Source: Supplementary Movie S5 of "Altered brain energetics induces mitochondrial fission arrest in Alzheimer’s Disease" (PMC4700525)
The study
The authors examine mitochondrial shape and dynamics in brain tissue from Alzheimer's patients and mouse models by 3D electron microscopy, and in live cultured mouse neurons by time-lapse imaging.

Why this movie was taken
It is one of three live-imaging conditions: untreated wild-type neurons, neurons from APP mice, and wild-type neurons treated with the GTPase inhibitor PGJ2. This one shows axonal mitochondria in cortical neurons from newborn (P1) APP mice, which carry human APP with the K670N/M671L mutations, after 7 days in culture. Mitochondria are stained with TMRM (red), a dye taken up according to membrane potential. Single panel, confocal, 100x oil objective. The cell body is located towards the top. The methods give one frame per second for 10 min (600 frames), but this file has about 145 frames, so its real frame interval is uncertain. No clock or scale bar is visible in the first and last frames.

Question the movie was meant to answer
How do individual mitochondria move along the axon, and does their shape or number change over time, in APP neurons?

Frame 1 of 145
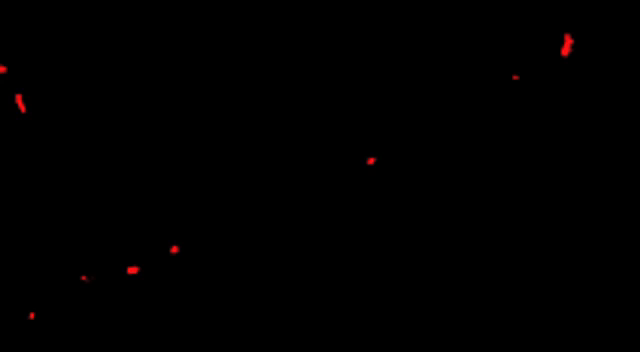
These cortical axons depend on mitochondria placed along their length to make ATP and buffer calcium far from the cell body. In neurons generally, kinesin-1, coupled through Miro and TRAK, carries mitochondria outward along microtubules, dynein brings them back, and anchors such as syntaphilin hold many in place. Drp1-driven fission and mitofusin/OPA1-driven fusion set their length and number. The movie asks how these processes run in neurons carrying mutant human APP, which favours amyloid-β production.

The axon itself is unlabelled, but a row of about seven TMRM-stained mitochondria traces its probable course, with the largest at the end nearer the cell body; two more off this row probably lie in another neurite or a branch. All nine hold enough membrane potential to retain TMRM, so they are respiring or at least polarized. They sit far apart, and most are short, dot-like organelles; only two are clearly elongated. Two very small ones are faint, which could mean lower potential, but small size or poor focus would look the same.

Short, scattered mitochondria are common in healthy cortical axons too, so this frame alone does not show an APP effect or excess fission. Which are docked and which are travelling cannot be told yet.

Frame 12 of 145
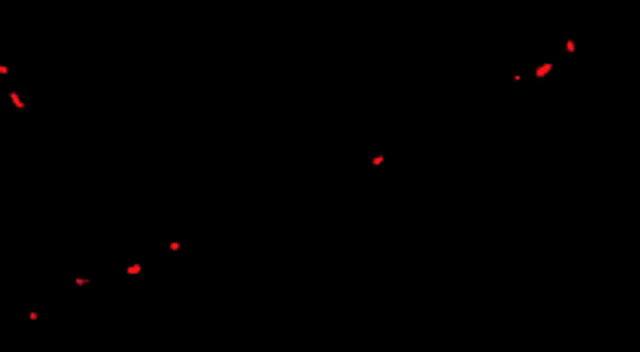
The largest mitochondrion, at the end nearer the cell body, has become two TMRM-positive organelles, and the larger is setting off down the axon. Its outline stays lumpy and nearly in place until about frame 8. By frame 10 it is drawn out with a narrow waist, and by frame 12 a small piece remains near the original site while the larger has moved several times faster than before, away from the cell body, almost reaching the tiny stationary mitochondrion.

This fits Drp1-driven fission at the waist followed by outward, probably kinesin-driven, transport. However, the lumpy start could equally mean two overlapping mitochondria, one of which simply left; TMRM cannot separate these. Both pieces stay bright, so neither visibly lost its membrane potential.

The mid-axon mitochondrion creeps about one body length toward the cell body, whereas most others barely shift, probably because they are docked. One division or departure says nothing yet about an APP effect.

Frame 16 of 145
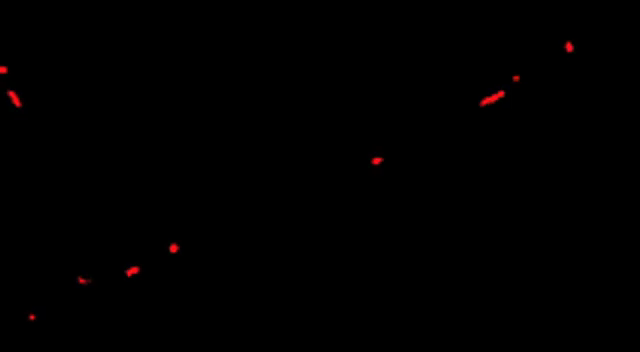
The departing mitochondrion is now in a sustained outward run, and it passes the tiny stationary one without fusing. It comes alongside in frames 13–14, close enough that the two signals touch, then leaves it behind in place and is well clear by frame 16. Near-contact was therefore not enough for lasting fusion, though a brief exchange of contents would be invisible with TMRM. The passing organelle probably follows a different microtubule within the same axon, while the tiny one is docked.

The mover also grows longer and thinner as it travels. Its speed stays nearly steady or drops slightly, so motion blur is an unlikely cause; its leading end simply outpaces its rear. Probably kinesin motors pull the front against drag or tethering at the back, reshaping the organelle without adding material. It does not divide here.

All ten mitochondria persist. The others, including the mid-axon one that crept earlier, show little movement beyond a small shared drift.

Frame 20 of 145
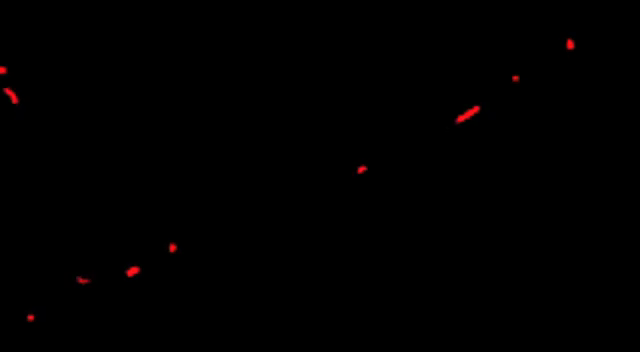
The first mover's outward run slows to about half its former pace, while the mid-axon mitochondrion reverses and jumps away from the cell body. The mover's step falls abruptly in frame 17, from about half its length per frame to a quarter or a third, and stays low through frame 20. Its length barely changes, so its earlier stretching has ended and front and rear advance together. Fewer engaged motors, probably kinesin, or more drag along the whole organelle would explain a slowdown without stretching. It runs straight, along the line of the axon, without dividing.

The mid-axon mitochondrion creeps outward through frame 19, then covers about four times its earlier step by frame 20, briefly outpacing the mover behind it. Axonal microtubules generally point their plus ends outward, so this probably means kinesin has gained control after dynein pulled the organelle back earlier; mitochondria often carry both motors. Release from an anchor could also explain the sudden jump, and a single step is not yet a sustained run.

In the probable second neurite, the elongated mitochondrion slides slightly and bows. All ten mitochondria remain polarized enough to hold TMRM, and none visibly divides or fuses.

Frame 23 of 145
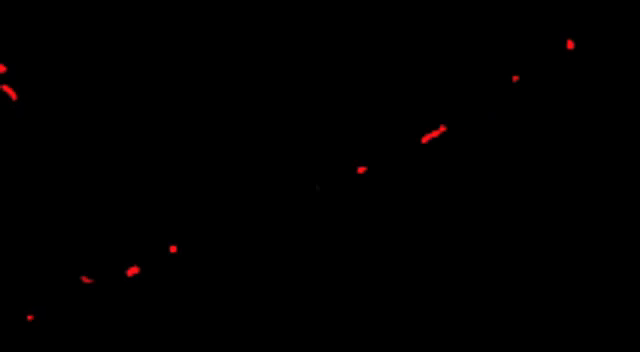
The first mover regains speed and continues its outward run, while the mid-axon mitochondrion has stopped. The mover's step rises in frame 21 and again in frame 22, nearly doubling from frame 20 to more than half its length per frame, and holds in frame 23. The earlier slowdown was therefore temporary: more of its motors, probably kinesin, have engaged, or local drag has eased. Its length barely changes. A shallow narrowing just ahead of its trailing end deepens in frame 23; this could be bending, local drag or an early constriction, and is not evidence of fission.

The mid-axon mitochondrion takes one small further step outward in frame 21, then drifts back by about the same amount, so its jump was a brief excursion. Such short back-and-forth shifts fit opposing motors or a loose tether, which this movie cannot distinguish. With it stalled, the mover has closed much of the gap between them.

Farther out, the faint mitochondrion creeps slightly toward the cell body, and the elongated one in the probable second neurite slides and straightens. All ten remain separate and retain TMRM.

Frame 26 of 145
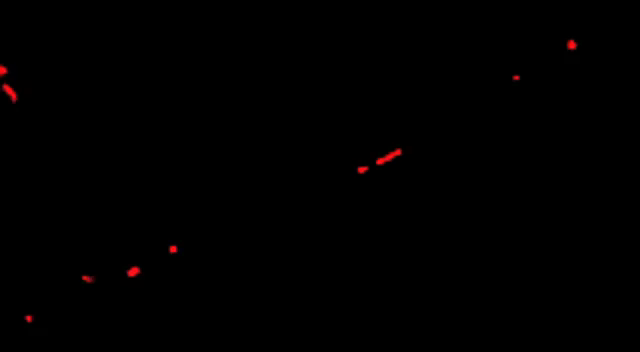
The first mover keeps running outward at a nearly even pace and has now come up just behind the stalled mid-axon mitochondrion. It covers about two-thirds of its own length per frame with no pause, so its outward motors, probably kinesin, remain engaged. By frame 26 only a small gap separates the two, and they have not touched. The mid-axon mitochondrion holds its place and shape throughout, which supports its being docked or tethered for now. It neither yields nor joins in as the mover approaches, so passing, stalling or fusing are all still possible.

The narrowing near the mover's trailing end fades in frame 24 but returns in frames 25–26 at the same place. The organelle stays in one piece at about the same length, so this is probably a lasting thin stretch seen better in some frames than in others, more than a passing bend; it may or may not lead to fission.

The faint mitochondrion farther out dims toward its inner end, probably by tilting out of focus, although uneven potential cannot be excluded. All ten mitochondria persist, with no division or fusion.

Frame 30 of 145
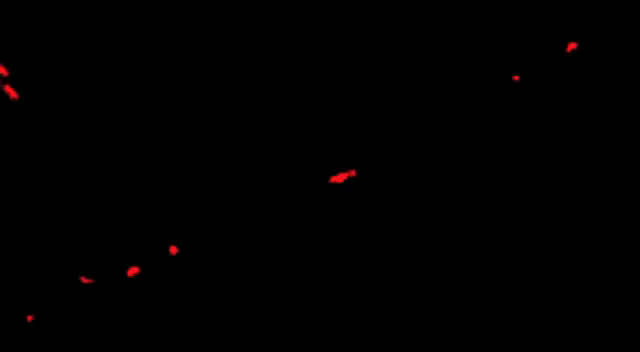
The mid-axon mitochondrion moves outward again just as the first mover catches it, and by frame 29 TMRM can no longer separate the two. It advances nearly its own length per frame in frames 27 and 28, while its neighbours stay in place, so my suggestion that it was docked holds only for its brief stop. It moves before any visible gap closes, so its own motors, probably kinesin, may have engaged; a push or pull through shared cytoskeleton or an unresolved contact is also possible.

The mover slows in frame 28, then recovers, and the joined signal keeps travelling outward. By frame 30 that signal is about as long as the mover alone but thicker toward its leading end. This suggests the two lie side by side, perhaps during overtaking. Mitofusin/OPA1-mediated fusion remains possible, and later separation or lasting shared movement would help distinguish them.

The faint mitochondrion farther out dims and partly recovers, more consistent with a focus change than lasting depolarization.

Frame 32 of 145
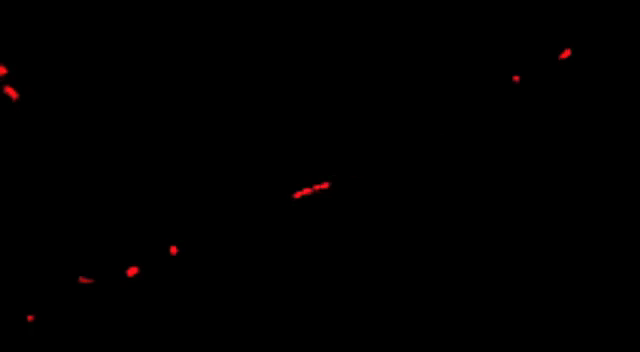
The two joined mitochondria are still travelling outward, and their changing shape favours overtaking over simple merging. The thickest stretch lay toward the front at frame 30, shifts to the trailing end in frame 31, and by frame 32 is replaced by a longer, thinner pair of segments with a narrow waist between them. The front keeps its pace while the rear falls behind in the last step, as expected if the faster mover, probably kinesin-driven, has slid past the mid-axon mitochondrion and now leads. Because TMRM never resolves a gap, a fused organelle being stretched, or one starting to constrict, remains possible; clean separation would support overtaking, though brief fusion followed by fission could look the same.

The small mitochondrion left near the cell body also starts outward, advancing about its own length over two frames while its tiny neighbour stays put, so this is not shared drift. It was therefore not permanently anchored. The rest barely move.

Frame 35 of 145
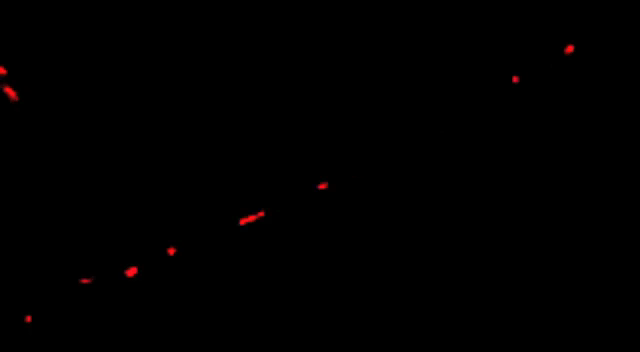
The two joined mitochondria part cleanly, which strengthens the overtaking interpretation. By frame 33 a gap opens behind a long leading organelle of about the first mover's earlier length, leaving a short one behind. The leader surges in frame 34, covering nearly its own length in one frame, its largest step so far, and then drops back toward the mover's earlier pace. It is therefore probably the first mover, perhaps freed from drag against its neighbour, and the trailer is the mid-axon mitochondrion. Their regained sizes argue against lasting fusion, although brief fusion followed by fission would still look the same with TMRM.

The mid-axon mitochondrion shifts outward once more in frame 33, then backs toward the cell body in frames 34 and 35, with the faster step last. It again switches direction, probably as dynein gains over kinesin; recoil on a tether is also possible. The two now move oppositely in the same axon, so local motor control on each organelle matters more than any bulk flow.

The small mitochondrion nearer the cell body also retreats and rounds up, so its outward start was only a short excursion. All ten retain TMRM.

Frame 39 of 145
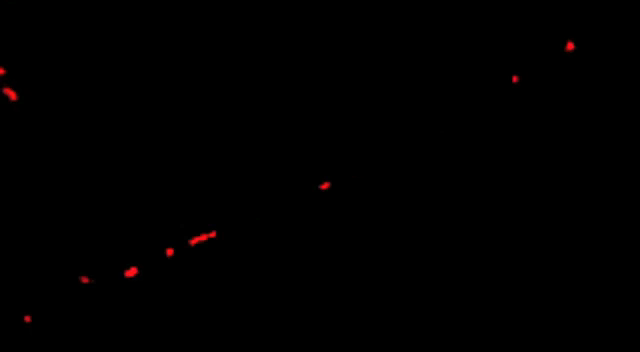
The first mover slows without reversing, then surges outward, so its outward drive, probably kinesin, is uneven rather than fixed. Its step shrinks from about half its length to roughly a quarter by frame 38, then jumps to nearly a full length in frame 39. Temporary drag, fewer engaged motors or a brief dynein tug-of-war could all slow it this way. It now sits just behind the next mitochondrion, which stays in place, and they have not touched.

A narrow neck sets off a small bead at the mover's trailing end through all five frames and is sharpest in frame 38. Its persistence makes a passing bend less likely than in frame 23; it could be an early constriction, though a thinned tubule or a tiny second mitochondrion towed along would look similar. The bead still travels with the body, so no fission has occurred.

The mid-axon mitochondrion stops retreating and barely moves, so its reversal was another short excursion. All ten retain TMRM, though the faint one flickers and changes shape.

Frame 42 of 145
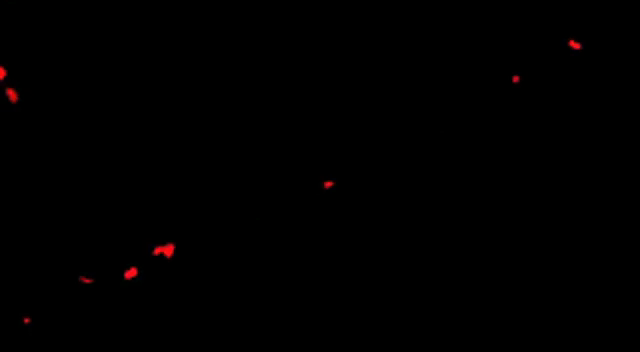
The first mover reaches the next mitochondrion along the axon and begins to slide across it, repeating the encounter it had with the mid-axon one. Its outward run continues through frame 40, leaving only a narrow gap. In frame 41 the two TMRM signals join, and the mover's rear advances less than half its previous step before catching up in frame 42. By then a thick region still marks the stationary mitochondrion's site, while a thinner end projects beyond it. This favours side-by-side overtaking, probably with brief steric drag, over end-to-end fusion. The joined signal also shortens, as bending or overlap would produce, though fusion cannot be excluded. The mover's trailing bead is less distinct in frame 40, returns in frame 41, then is lost in the overlap, so fission remains unproven.

The mid-axon mitochondrion moves about one body length toward the cell body, then snaps back by frame 42. That rapid return fits a tether or alternating dynein and kinesin.

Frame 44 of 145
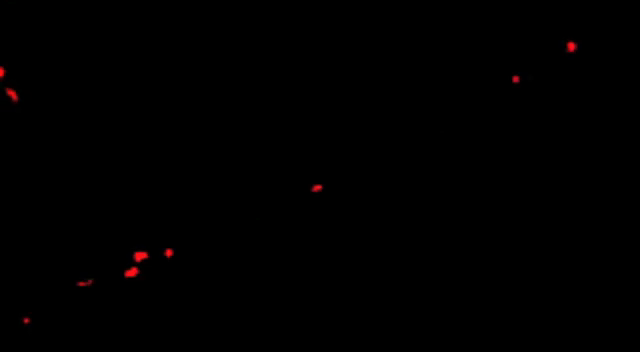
The first mover pulls clear of the stationary mitochondrion, so this second encounter also ends in passing rather than lasting fusion. A gap opens in frame 43 and widens in frame 44 as the mover continues outward. The one left behind stays at its original site as a compact dot, probably docked. Brief fusion followed by fission would leave the same TMRM picture.

The mover comes out shorter and thicker, without a distinct trailing bead. The count is still ten, which argues against the bead having split off as an extra organelle. It may have been drawn back into the body, although some of the mover's material could have passed to its neighbour unseen. Already the mover lies close beside the next mitochondrion outward, with a narrow gap between them.

The mid-axon mitochondrion moves outward again, about one body length, mostly in frame 43, then slows. This reads as another intermittent kinesin-type excursion. The small mitochondrion nearest the cell body rounds up with a slight outward shift.

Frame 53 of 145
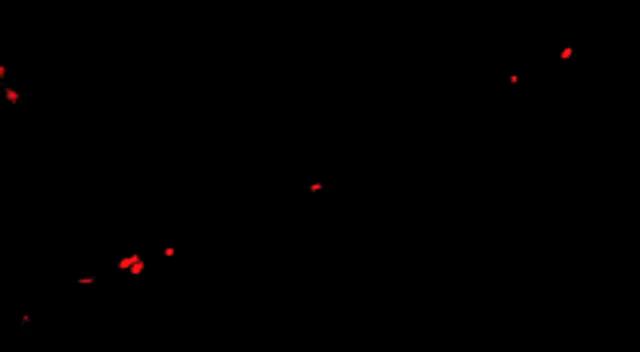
The first mover's long outward run has stalled beside the next mitochondrion, the first encounter in which it has not pulled past quickly. It draws alongside by frame 45, their TMRM signals touch from frame 48, and it slides further outward in frame 50. It slips back in frame 51 and partly regains the ground by frame 53, gaining only about one body length overall. Motors may be less engaged, or a local anchor or steric contact may hold it. In reconstituted transport, syntaphilin anchoring stalls both kinesin and dynein, whereas calcium did not stop Miro1–TRAK–kinesin complexes (PMC10011603).

Two lobes remain distinguishable as the neighbour turns and shifts slightly toward the cell body, so close contact is clear but fusion is not. The mover's inner end thins into a tail again, suggesting that the earlier trailing bead was a flexible part of it.

In the probable second neurite, the elongated mitochondrion shortens, rounds and dims. This could be a real change of shape or an organelle turning end-on or leaving focus. The small mitochondrion nearest the cell body creeps outward, while the mid-axon one only jitters. The outermost faint one dims and flickers, so lasting depolarization is unproven. All ten persist.

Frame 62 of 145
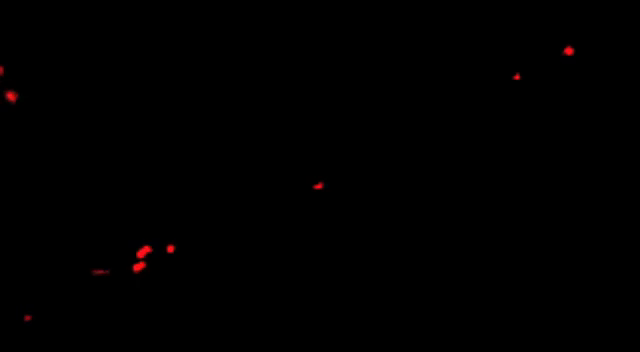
The first mover has reversed: it now backs toward the cell body, giving up ground it gained beside its neighbour. It steps back by frames 55–56, holds through frame 59, then retreats again by frame 62, about one body length in all, with its tapered inner end leading. The neighbour stays near its site, so this is not shared drift. Dynein has probably gained over kinesin, though recoil on a tether could also produce these modest steps.

The contact resolves without lasting fusion. The two TMRM signals merge in frame 55, a waist between them deepens through frame 60, and they part in frames 61–62, both organelles keeping roughly their own sizes. A brief exchange of contents would be invisible.

The next mitochondrion outward also starts toward the cell body, covering slightly more than its own length between frames 59 and 62 while thinning and dimming. Motion or a focus change could explain the dimming as well as lower potential. All ten persist.

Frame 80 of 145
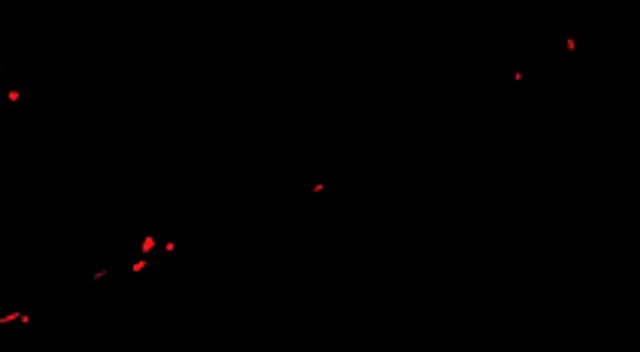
The first mover's retreat runs out. It takes one more step toward the cell body by frame 65, then mostly holds its place. In frame 72 it briefly stretches outward, with a small bead beyond a narrow neck, and by frames 73–74 it has recoiled with its long axis across the axon. A short-lived pull from outward motors, probably kinesin, against a tether at its rear would produce such a stretch and recoil. It then stays close to the stationary dot it overtook earlier, without touching.

Farther out, an elongated, well-polarized mitochondrion enters from beyond the imaged stretch at frame 68 and travels toward the cell body until about frame 74, then nearly stalls just short of the outermost dot. If it is in the same axon, this is retrograde, probably dynein-driven traffic. The outermost dot regains TMRM signal. The faint mitochondrion slips back outward and nearly vanishes in frame 79; several others dim then too, so focus explains at least part of this.

In the probable second neurite, one mitochondrion disappears at the field edge after frame 69, most likely by moving out of view. The other brightens but stays round. The visible count briefly reaches eleven, then returns to ten, without clear fission or fusion.

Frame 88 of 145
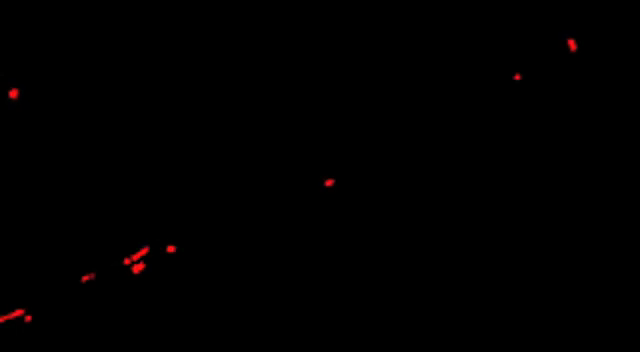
The first mover unfolds and extends outward again, pushing a small bead ahead of its leading end. It rounds up through frame 84 and shifts slightly toward the stationary dot in frame 85. In frame 86 it draws out along the axon with a narrowed tip, by frame 87 the tip is a bead, and in frame 88 the organelle's rear leaves the dot behind with the bead still in front. Counted separately, the bead raises the visible number to eleven.

The TMRM signal dips between bead and body but never disappears, so a thin connecting neck is at least as likely as completed fission. Kinesin pulling on the outer end could draw out such a tip, as in the brief stretch at frame 72, and Drp1 could later cut the neck. A second small mitochondrion riding at the front is also possible.

The mid-axon mitochondrion moves about one body length toward the cell body between frames 83 and 85, then stops. The faint one bends, brightens and shifts outward. Its recovery argues against lasting depolarization, though refocusing could contribute.

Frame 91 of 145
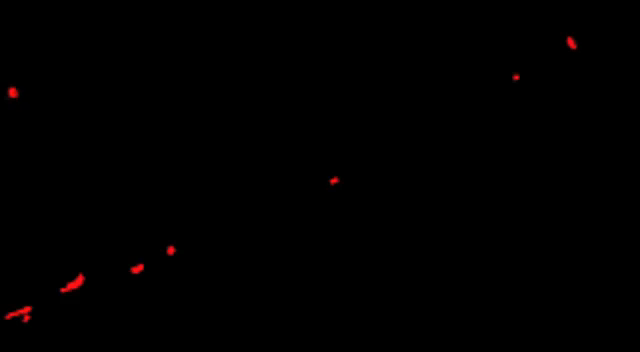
The first mover has resumed a fast outward run, slipping past the neighbour where it stalled earlier and catching the faint mitochondrion beyond. The neighbour stays in place, so whatever held the mover there has released. Its outward motors, probably kinesin, move it more than half its length per frame, then its rear jumps about two lengths in frame 91.

The small bead leads the mover at nearly the same pace. This coordinated travel weakens the case for completed fission and suggests a tubule too thin to resolve, though two separate organelles on one track could look alike.

By frame 91 mover, bead and faint mitochondrion form one thick TMRM signal, leaving nine resolvable objects. That signal lies outward of the faint one's former site, so the faint mitochondrion probably moved too, pushed, carried or under its own motors. Overlap or fusion could explain this; later separation would help.

The elongated newcomer creeps toward the cell body beside the outermost dot.

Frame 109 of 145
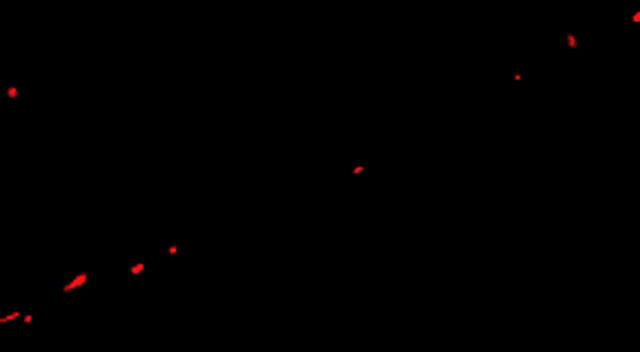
The combined mover and faint mitochondrion now behaves as one organelle, which shifts the balance toward fusion. Its single TMRM signal runs outward until about frame 97, reverses toward the cell body through frame 103, and nearly stalls by frame 109 close to where it began. It shortens, stretches and bends, yet never resolves into two comparable parts, whereas earlier overtakings separated within a few frames. Mitofusin/OPA1-mediated fusion is therefore plausible, but stable side-by-side attachment would look the same without a content-mixing marker.

A small bead shows again at its outer end in frames 97–102, across a thin but still TMRM-positive neck, and then shrinks back. This end may repeatedly draw out a thin tip, or may carry the same small mitochondrion that led the mover.

The mid-axon mitochondrion, still until about frame 97, then travels roughly three body lengths toward the cell body and slips slightly back after frame 107. This is its longest inward run so far and fits dynein-driven transport after release from a loose tether better than another brief excursion.

The elongated newcomer reverses outward by frame 92 and partly leaves view, while the outermost dot stays. A polarized mitochondrion edges in from the cell-body side at frame 102, then lingers, bringing the visible count back to ten.

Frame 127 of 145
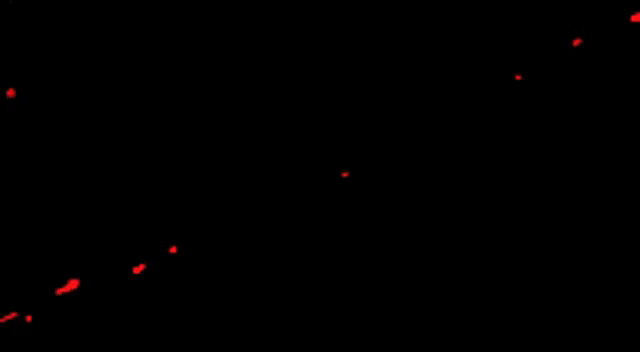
The combined mitochondrion still behaves as one organelle, now reshaping more than it travels. It shortens and thickens through frames 115–121. In frame 124 it throws out a thin outward tail ending in a bead, most of which is drawn back by the next frame, and it ends about a third of its length farther along the axon. Motors, probably kinesin, may be pulling on its outer end while the rear is held. Long persistence as a single TMRM signal further supports fusion, but stable attachment remains possible. The bead's neck keeps some TMRM signal, so no fission is shown.

The mid-axon mitochondrion reverses, stepping about one body length outward in frame 115 and then creeping. It gives back part of its inward run, so my suggestion of release into sustained dynein transport was too strong; alternating motors or a loose tether fit better.

Several small, well-separated mitochondria dim together in frame 112, which suggests a focus shift rather than depolarization. Most largely recover by frame 115, but the mid-axon one stays dimmer.

The newcomer at the outer edge and the mitochondrion at the cell-body edge each slip mostly out of view and return, short two-way shifts like those of the mid-axon one. The rest hold position, and ten remain visible.

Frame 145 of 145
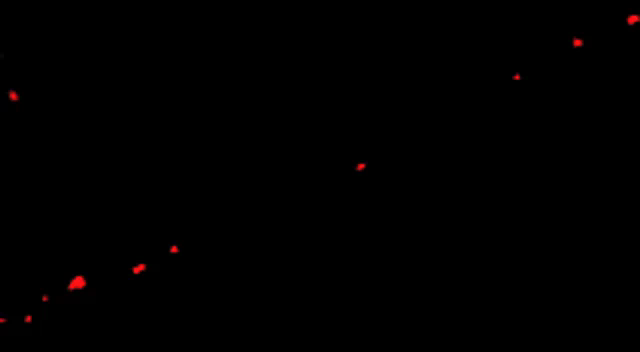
The combined mitochondrion releases a small piece from its outward end, the movie's strongest candidate for fission. Its tail thins to a bead at frame 130, draws back by frame 133, and narrows again by frame 140. By frames 141–142 only a weak signal joins bead and body. In frame 143 a dark gap separates them, and by frame 145 the bead lies about two of its own lengths farther out, after a small backward slip, while the parent stays put and rounds up. Unlike the earlier beads, this one clearly moves independently. Kinesin pulling on a thin neck that Drp1 then cuts would fit, but the bead could also be an attached mitochondrion coming loose, perhaps one carried at this end all along, which slightly weakens the fusion reading. It dims as it leaves but retains TMRM, so it remains polarized.

The mid-axon mitochondrion creeps toward the cell body, jumps just over one body length in frame 143, then slips slightly back, again probably under alternating motors. The elongated newcomer mostly leaves view outward.

Eleven mitochondria are now visible, but entries and exits contribute to that number. Most barely move, and this movie alone cannot assign any of this to mutant APP.

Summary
Cortical axons are supplied by a mix of stationary and motor-driven mitochondria, probably moved by kinesin and dynein. Times are in frames because the interval is uncertain. Nine TMRM-stained, mostly short mitochondria were visible at frame 1. Between frames 8 and 12 the largest resolved into two pieces, by fission or by separation of overlapping organelles, and the larger ran outward at an uneven pace, slow in frames 17–20 and 36–38 and fastest in frames 34 and 39. It passed a tiny stationary mitochondrion (13–16), the mid-axon one (29–33) and a stationary dot (41–44). It stalled beside the next (45–53), backed up (54–65), stretched outward and recoiled (72–73), and stayed turned across the axon (74–80). From frame 86 it ran outward again, joining the faint mitochondrion by frame 91. The joined signal never split back into two comparable organelles, but reshaped and released a bead by frame 145. The mid-axon mitochondrion repeatedly changed direction, while most others held position. At the end eleven were visible, all still polarized enough to retain TMRM. Faint spells mostly recovered; because the brightest signals are clipped, a modest loss of potential in larger mitochondria would not show.

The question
Partly. One mitochondrion made long outward runs (frames 10–44 and 86–97) with pauses and reversals, the mid-axon one shuttled both ways, and most barely moved. Shape changed most in the moving organelle, which stretched (13–16), rounded (80–84) and drew out tails (86–90, 124–142). One in the probable second neurite also went from elongated to round (42–50) and stayed so, though turning end-on could look the same. The visible number rose from nine to eleven, but entries, exits and overlaps contributed. Candidate fissions are frames 8–12 and, more convincingly, 141–143; candidate fusion is frames 91–127. TMRM confirms none of these because it cannot show membrane continuity or mixing. In the untreated wild-type movie a compact mitochondrion also separates from a cluster and travels away, so such departures are not specific to APP neurons. That control is embryonic, this culture newborn, and one axon each cannot reveal an APP effect.

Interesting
First, contact rarely led to lasting union: several passes separated (frames 13–16, 29–33, 41–44), whereas the encounter at frame 91 did not. In fly axons most fusion and fission events do pair a moving with a stationary mitochondrion (PMC4705540), so partner or contact time may decide the outcome. I am confident of the separations, unsure of fusion. Matrix photoactivatable GFP, with and without mitofusin knockdown, would test it.

Second, small beads formed repeatedly at the ends of one organelle: at its trailing end, coming and going from about frame 23 to 41, and at its leading end at frames 72, 86–90, 97–102, 124 and 130. Until frame 140 each was drawn back or lost in overlap; only the last moved off independently (141–145). Thin tubules that usually hold and sometimes break would fit, as would a small mitochondrion carried along. In control cortical axons, nearly every fusion is matched by a fission, keeping mitochondria near 1 µm (PMC6258764). Confidence is moderate for the shapes, low for the mechanism. Outer-membrane and Drp1 imaging, followed by correlative electron microscopy, would reveal necks.

Third, the mid-axon mitochondrion moved out and back but finished about one body length from its starting site (frames 1, 80 and 145), perhaps through a loose tether or alternating motors. In reconstituted transport, TRAK adaptors avoid a direct tug-of-war and syntaphilin stalls both motors (PMC10011603), which makes switching and tethering attractive explanations. The return is clear, but chance could explain it. Longer tracking with syntaphilin loss, plus motor inhibition, would distinguish these.

